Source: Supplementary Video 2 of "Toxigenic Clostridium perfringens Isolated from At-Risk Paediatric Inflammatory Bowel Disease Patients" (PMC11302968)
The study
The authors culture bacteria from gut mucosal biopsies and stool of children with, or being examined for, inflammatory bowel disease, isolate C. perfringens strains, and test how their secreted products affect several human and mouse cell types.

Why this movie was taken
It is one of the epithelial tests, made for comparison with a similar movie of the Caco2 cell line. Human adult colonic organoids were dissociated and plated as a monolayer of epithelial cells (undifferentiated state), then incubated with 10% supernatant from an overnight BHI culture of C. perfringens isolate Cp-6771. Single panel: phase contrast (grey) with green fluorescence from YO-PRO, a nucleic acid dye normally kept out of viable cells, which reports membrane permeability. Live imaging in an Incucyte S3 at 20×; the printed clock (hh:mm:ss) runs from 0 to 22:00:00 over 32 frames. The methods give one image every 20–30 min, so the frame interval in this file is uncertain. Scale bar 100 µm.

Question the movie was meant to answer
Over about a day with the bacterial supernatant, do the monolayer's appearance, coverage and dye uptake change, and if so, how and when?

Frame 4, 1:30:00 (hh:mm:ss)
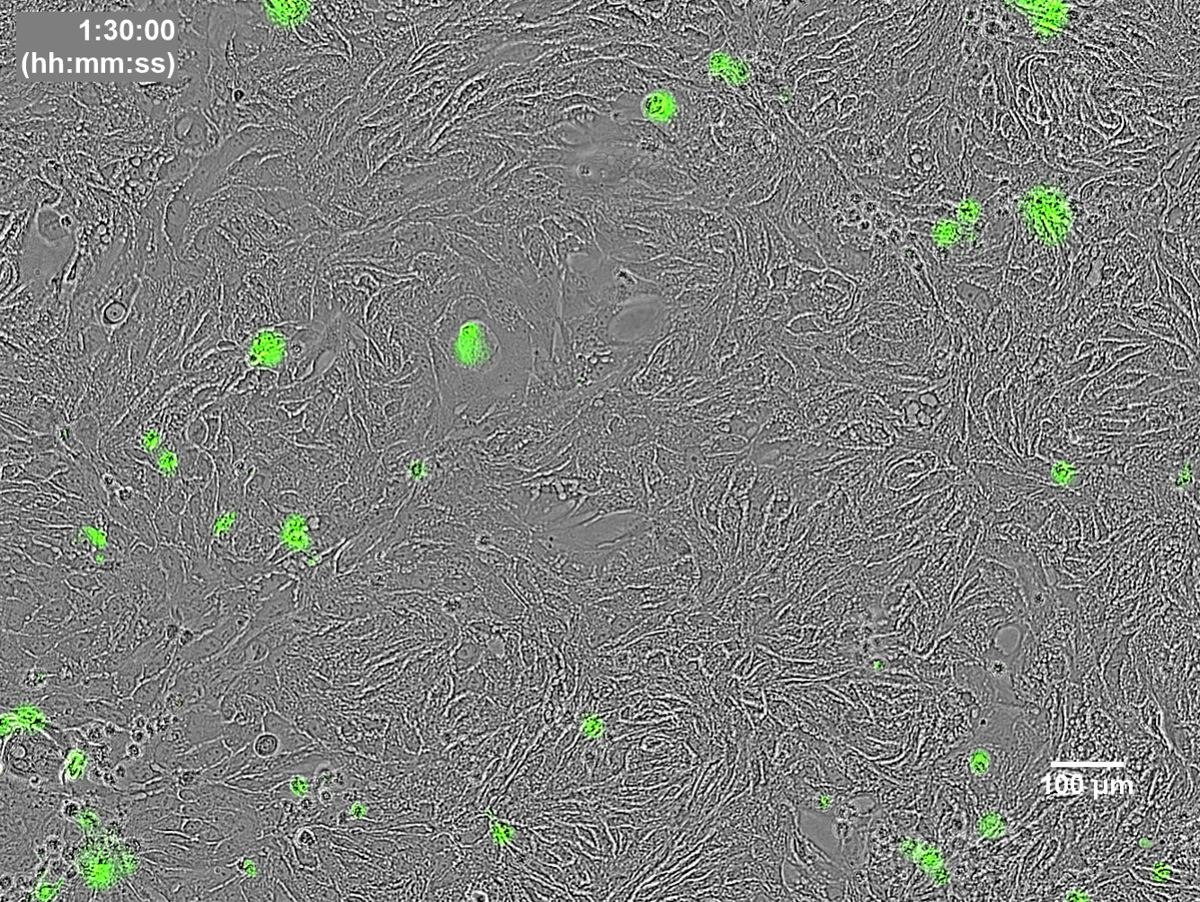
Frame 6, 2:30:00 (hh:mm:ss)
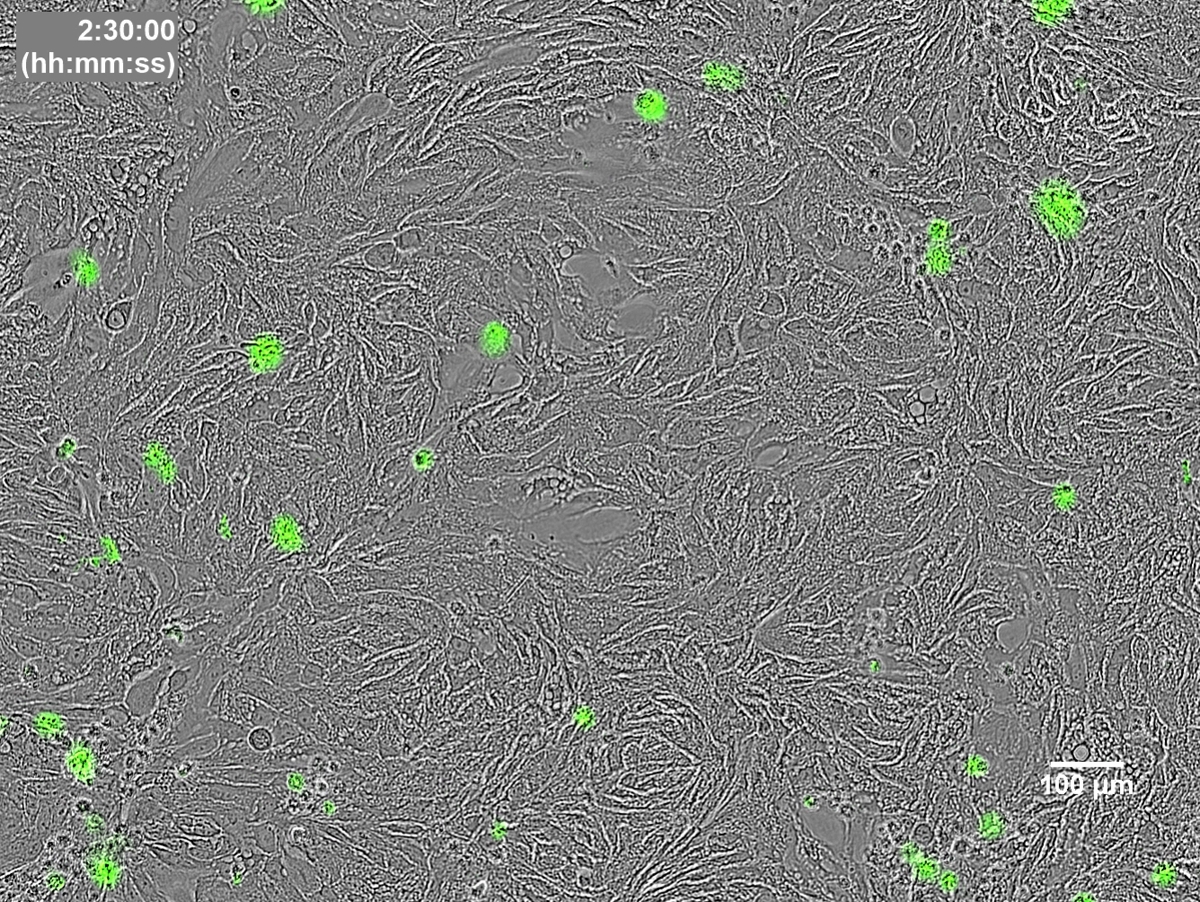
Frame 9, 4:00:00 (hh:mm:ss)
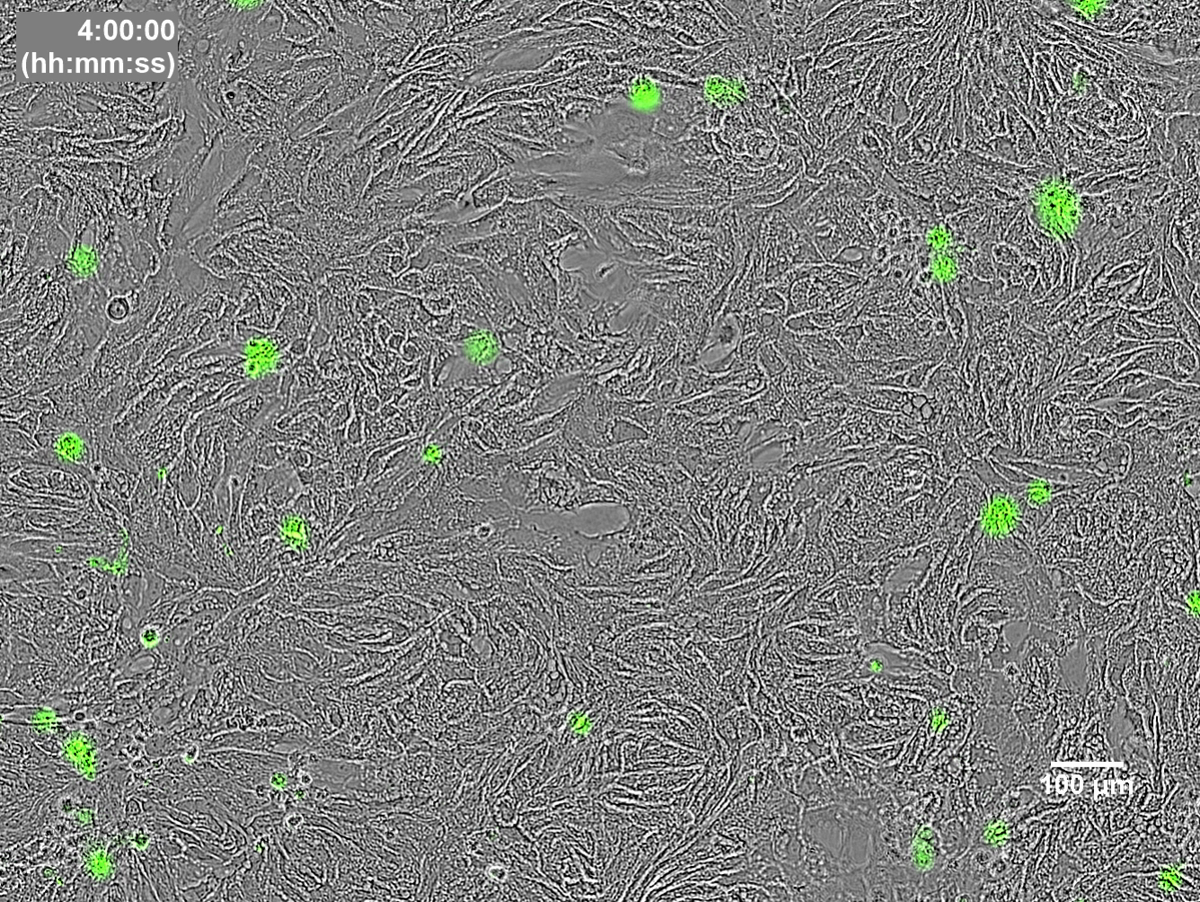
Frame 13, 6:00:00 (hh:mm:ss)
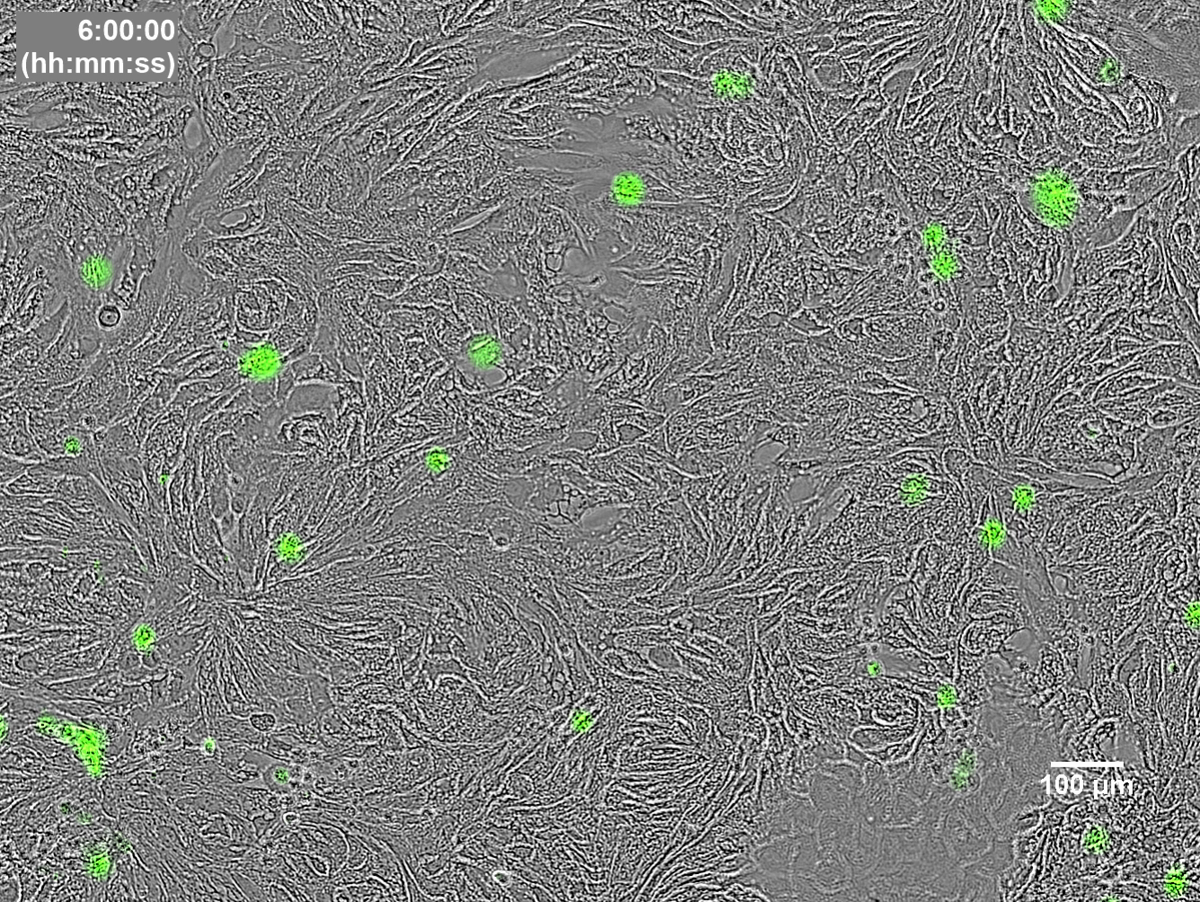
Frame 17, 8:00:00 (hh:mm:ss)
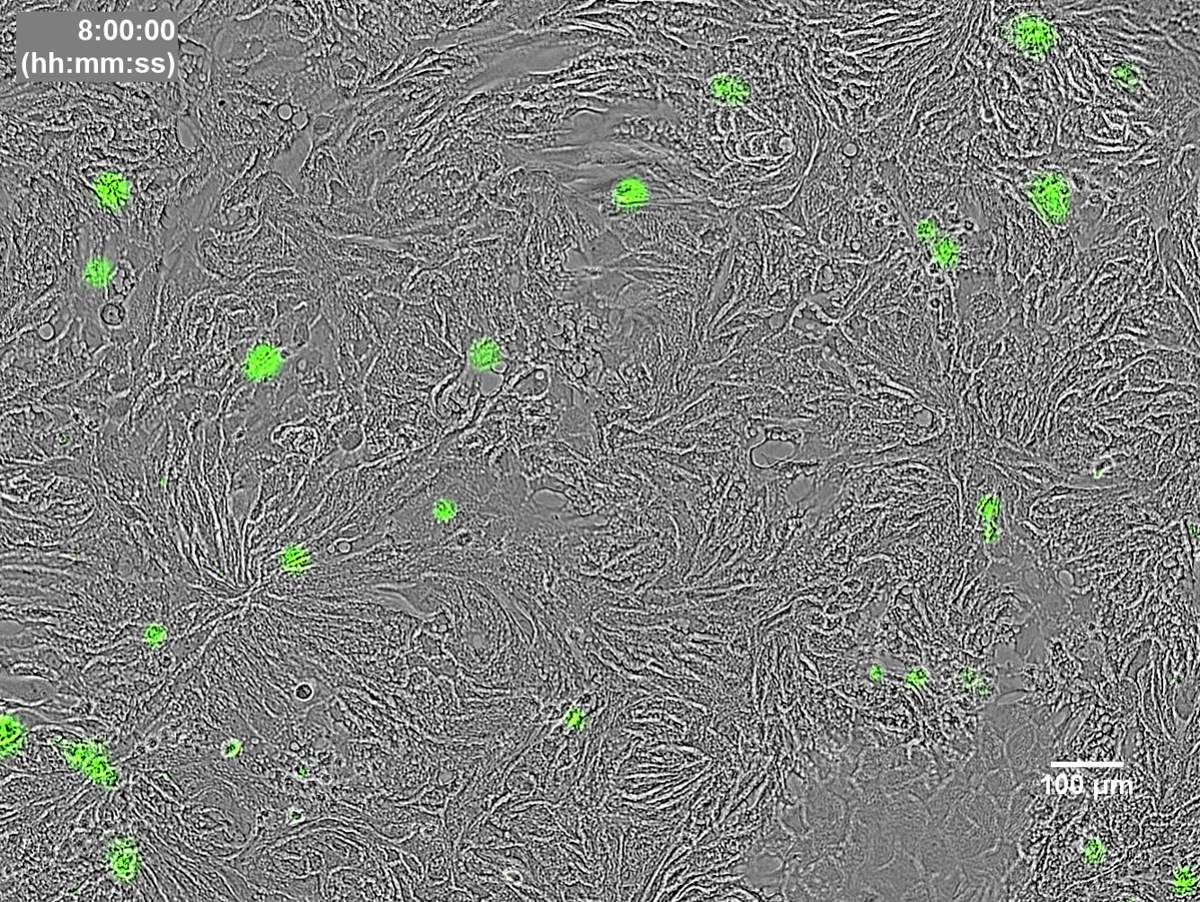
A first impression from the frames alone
An undescribed attached-cell death beside the future star focus, ending just as the star forms. Seen: a small dark body among flat cells (about 1.5-2.5 h) rounds up with a bright halo by about 3-3.5 h next to a smooth, polygonal thin area. It fills with YO-PRO between about 4.5 and 5.5 h. The thin area shrinks over the same hours, and the surrounding elongated cells become radial at 4.5-5.5 h with their focus close by. The body stays next to the focus while its signal shrinks to a speck by about 16 h. The notes count two early flat-cell deaths and do not list this one. Inference: neighbours closing over a dying or shrinking flat cell may have drawn the sheet toward one point and seeded the star. The reverse is also possible: crowding or shear at a pre-existing alignment defect may have killed the cell. In other epithelia, deaths and extrusions are known to associate with certain alignment defects.

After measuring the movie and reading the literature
A dying cell near a forming star pattern
One dying cell appeared near the place where gut cells lined up into a star, but it lay well off the star's centre and moved away from it, and nothing in this single example shows that the death caused the star or the star caused the death.

The tests that would establish cause either failed to discriminate or could not be run. Tissue flow does not favour the star's focus over the dying body, there is no untreated organoid movie, and there is one star with one nearby death. The conclusion is limited to this one event.

What is seen is real but differs from the description. A dark granular body is present from about 1 h and rounded by 3 h, though its identity across frames 3-6 is inferred. Dye is first clear at 2.5 h, about 2 h earlier than reported, peaks at 5.5-7.5 h and is almost gone by 16 h. Radial alignment at the star's site exceeds the rest of the field at all four window sizes from 4 h; a weaker rise at 2-3.5 h depends on the window. Thus the body darkens and starts to stain before the star is secure, which keeps death first possible, while the weak alignment at 2 h keeps alignment first possible too.

Place argues against a seed. In 9 of 9 frames checked while the star formed, the body was 79-118 px from the strongest radial point; it came within 41-57 px only at 9-15 h, after the focus moved. It recedes from the early focus. Proximity is unremarkable: over half of random points have a dye-positive blob within 100 px. Away from the star, 0 of 6 testable new dye-positive events was followed by comparable radial order.

The body's attachment is unclear. Its steps correlate with the tissue around it (r=0.92), but to 5 h it travels about 53 px while the tissue moves about 16, so it may be extruded or loosely held.

Flow was measured twice. It is inward about both focus and body in 11 of 12 intervals. Ranked against all other centres, the focus averages 0.20 and the body 0.33, and at 1-1.5 h the body ranks as the stronger sink. This goes partly against my reading and decides nothing.

A large flat-cell patch covered the site at 0.5-1 h and was almost gone by 1.5 h. Its closure might explain the star, but only 1 of 3 large patches that vanished left a lasting star, and the measure is sensitive to contrast. The star's origin is undetermined.

The paper shows viability, bulk dye uptake and coverage and does not report the event. Extrusion near alignment defects is a known subject. The Caco2 movie has no star but is a weak control. The finding is best taken as a bystander death, with low interest.

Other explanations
1. Death seeded the star. 12%. For: body darkens and first stains before robust order; early sink rank favours the body. Against: star not centred there; body recedes from the focus; 0 of 6 comparable events away from the star was followed by a strong star. A single positive case cannot settle it.
2. Early crowding or shear killed the cell. 15%. For: a weak rise in order at frame 5 (matched by 2% of boxes at 110 px) and a focus sink rank of 0.01 at frame 5 come just before first clear dye at frame 6. Against: the body was already dark at frame 3, and the focus is a bottom-5% sink in only 2 of 12 intervals.
3. Loose or already extruded cell sliding on the sheet. 18% (would also make it a bystander). For: from frames 3 to 11 it moves about 53 px left while the surrounding tissue median sums to about 16 px, so it outruns the sheet roughly threefold; many floating bodies lie nearby; identity uncertain in frames 3-6. Against: horizontal steps correlate with the tissue (r=0.92 over 15 intervals), later displacement matches it, and dye rises gradually in one body.
The percentages cover the body's role; the flat-patch origin is a separate question.

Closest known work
Nearest, PMC10112887 (opened): a model in which extrusions correlate with half-integer alignment defects, tested against random placement; it cites epithelial experiments. Same: cell loss and alignment defects. Different: here a star (+1), one event, no proximity above chance. Left as new: only an undescribed instance, with no demonstrated association.
PMC8963879 (opened): inward growth makes asters in bacteria. Same: radial order as an area is filled. Different: organism; in this movie only 1 of 3 lost patches gave a star.
PMC7810754 (opened): MDCK neighbours protrude and contract to extrude an apoptotic cell. Same: closure over a dying cell. Different: the passages read concern immediate neighbours.
PMC11925399 (opened): Hydra asters focus stretch and rupture. Same: aster and tissue damage. Different: ruptures at the focus itself, whole animal.
PMC10372565 (abstract only): fibroblasts on imposed +1 defects.

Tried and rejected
Withdrawn from my first draft: inward flow as evidence for the focus. Flow about the focus is inward in 11 of 12 intervals, but so it is about the body (11 of 12). The fitted stagnation point near the focus in 4 of 12 intervals is also weak, because the focus is close to the middle of the fitted area. A ranking against all centres in a wider area gave mean rank 0.20 for the focus and 0.33 for the body, in the lowest 5% in 2 of 12 and 3 of 12 intervals; the focus was even the weakest sink at frame 8. Flow does not decide.
Withdrawn: flat-patch closure as the leading cause at 65%, after 1 of 3 patches gave a lasting star and the flatness measure proved to swing with image contrast.
Withdrawn: "in step with the tissue"; steps correlate but the body outruns the tissue early.
Other: first PIV gave almost no vectors near the body; a check returned nothing; the synthetic 5% contraction was recovered, so the method works on clean motion. Stage drift is at most about 1.3 px per step, but frame-to-frame image correlation is only 0.04-0.17. Blob onsets may include floating bodies arriving. Not possible here: ablation, untreated layer, finer time steps.

